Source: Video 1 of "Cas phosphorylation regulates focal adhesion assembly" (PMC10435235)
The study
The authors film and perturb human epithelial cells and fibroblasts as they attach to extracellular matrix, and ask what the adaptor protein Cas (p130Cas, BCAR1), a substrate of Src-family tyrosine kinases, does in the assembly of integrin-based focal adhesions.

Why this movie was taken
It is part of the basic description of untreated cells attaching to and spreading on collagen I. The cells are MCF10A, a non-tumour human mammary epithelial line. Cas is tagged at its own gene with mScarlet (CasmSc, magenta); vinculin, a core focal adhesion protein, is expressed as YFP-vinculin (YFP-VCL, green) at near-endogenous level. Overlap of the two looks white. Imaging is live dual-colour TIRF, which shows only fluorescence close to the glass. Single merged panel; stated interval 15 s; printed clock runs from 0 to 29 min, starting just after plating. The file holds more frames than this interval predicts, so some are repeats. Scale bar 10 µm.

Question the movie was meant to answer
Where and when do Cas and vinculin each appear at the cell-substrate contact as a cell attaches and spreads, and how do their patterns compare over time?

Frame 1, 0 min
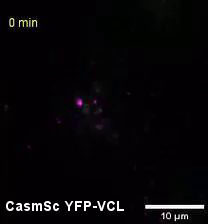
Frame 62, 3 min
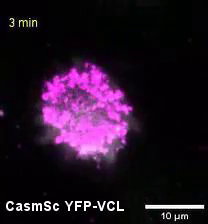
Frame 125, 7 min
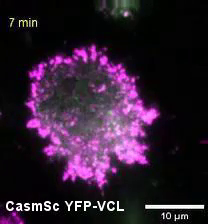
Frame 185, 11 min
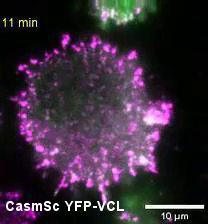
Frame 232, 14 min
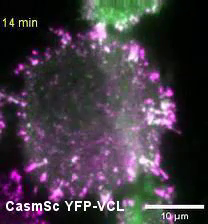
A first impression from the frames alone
Cas clusters form the first contact and vinculin builds up in them minutes later. Seen: from 0 to 7 min the contact is made of Cas-dominated clusters with little matching vinculin. Rim adhesions then whiten from about 9 min while new Cas-rich ones start farther out. Dim haze beyond the clusters carries both proteins, so closeness to the glass alone does not explain the Cas excess. Established: vinculin binds talin, and Cas is often treated as a component of vinculin-containing adhesions that can dock through vinculin. Inference: Cas reaches early integrin clusters by a route that does not need much vinculin, so it could act upstream of adhesion assembly and not as a passenger. Display saturation and different tag brightness limit the claim about low vinculin.

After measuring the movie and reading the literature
Cas clusters come first, vinculin joins later
When a human breast cell lands on collagen, the adaptor protein Cas gathers at the first contact points and the adhesion protein vinculin catches up about a minute later, which is the source paper's own headline result.

As this MCF10A cell lands on collagen, its first contact is a patch of Cas-dominated clusters. Vinculin is present but weak. Inside bright Cas clusters the green-to-magenta ratio is 0.36 at 1.75 min, 0.55 at 10 min and 1.04 at 27.5 min. Followed from the moment Cas appears, spots born at 4-9 min go from 0.36 to 0.62 at 4 min of age and 0.90 at 10 min, and spots born at 9-15 min start Cas-rich again. Vinculin peaks inside Cas in 22 of 32 sector-times and outside in one. The same change of composition appears in 6 of 6 untreated or control panels from four other movies, though not in their latest adhesions on collagen or fibronectin.

Timing is less secure from these files. Without local background subtraction the lag is 44 s (CI 23-61 s), with a same-signal control at zero, and positive in 6 of 6 other panels. With local background subtraction it is not significant in the main movie and positive in only 2 of 7 panels. My measure also missed the paper's longer delays after Crk+CrkL loss or eCF506. The compressed, partly saturated display movie (39% of Cas pixels at frame 42) cannot settle the lag alone.

Three corrections to the reader. The onset lag is under a minute; the full colour change takes minutes. In the earliest clusters whitening is mostly Cas leaving, and vinculin build-up is clear only in later ones. The haze argument fails after about 3 min.

The source paper reports the finding as the title of Figure 1 and describes Video 1 in nearly the reader's words. It measures a mean lag of 43.8 s over 19 cells and ran most of the tests the reader asked for: swapped colours (44.6 s), vinculin and Cas depletion, other adhesion markers and integrin conformations, and untagged proteins. So the inference that Cas acts upstream is supported, by the paper more than by the pixels. Limits: vinculin knockdown was inefficient, earlier work found Cas localisation partly dependent on vinculin, and live integrin itself trails Cas. How Cas docks is untested here.

The one residue I did not find reported is that the Cas-rich start fades with time, in 7 of 7 untreated or control panels. It also happens in an already spread migrating cell, so background or bleaching is the likelier cause; I give it 7%. The finding is real and already the paper's main result.

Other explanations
Display scaling or saturation makes vinculin look low: partly true for how strong the magenta looks (39% saturated at frame 42), but equal clipping keeps the lag at 28-30 s; 7% as the whole explanation.
Background contribution to the measured lag: local background subtraction removes a significant lag in 5 of 7 untreated or control panels. This could mean the display movies are too compressed, or that part of my lag is ventral haze. The paper's pipeline also used a top-hat, on exported image data, and kept the lag. 5% as the whole explanation.
Tag brightness, maturation or mScarlet bleaching: undoing an imagined 1.5-2.5-fold bleach shortens the lag to 21-25 s; the colour swap and untagged staining exclude it as the whole cause; 3%.
Channel misregistration: 2 px shifts in four directions leave the lag; 1%.
Closeness to the glass: would raise both channels together; haze and cluster ratios differ only early, so this control is weak; 5%.
Cas clusters without integrin (the reader's refuter): live beta1 lags Cas by 58-61 s, yet staining finds inactive beta1 with phospho-Cas at the outer edge. 'Early integrin clusters' holds only in that sense.

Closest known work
PMC10435235 (opened; source): nearest, same result and same movie, with controls. Nothing of the submitted finding is left as new.
PMC3901934 (passages opened): Cas SH3 binds vinculin; Cas localisation reduced in FAK-null or vinculin-null cells; says Cas is recruited early. Differs: partial dependence on vinculin.
PMC8791637 (passages opened): phospho-Cas condensates promote integrin clustering; lists Cas among proteins that seem to assemble simultaneously. No Cas-vinculin timing in the passages read.
PMC2956669 (passages opened): Cas phosphorylation raises adhesion assembly and disassembly rates, measured with paxillin; no vinculin order in the passages read.
PMC8009661 (passages opened): talin, vinculin and paxillin arrive together in maturing nascent adhesions; Cas not the marker.
Donato et al. 2010 (cited in the source, a check, not opened): Cas and paxillin simultaneous in fibroblasts.
PMC8266394 and PMC5390273: seen in search only.

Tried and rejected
Local background (top-hat) lag: significant in 2 of 7 untreated or control panels; siCrk was even reversed (-15 s, CI -28 to -6) and siCtrl was -15 s (CI -33 to 1). My lags did not reproduce the paper's longer delay for Crk+CrkL loss (-7 s and 2 s, paper longer) or eCF506 (21 s and -18 s); the display panels hold one or two cells each with diffuse green, so I draw no conclusion on perturbations. My integrin lag (17-22 s) is shorter than the paper's 58-61 s. Bleaching, misregistration and clipping were tested and do not remove the main lag.

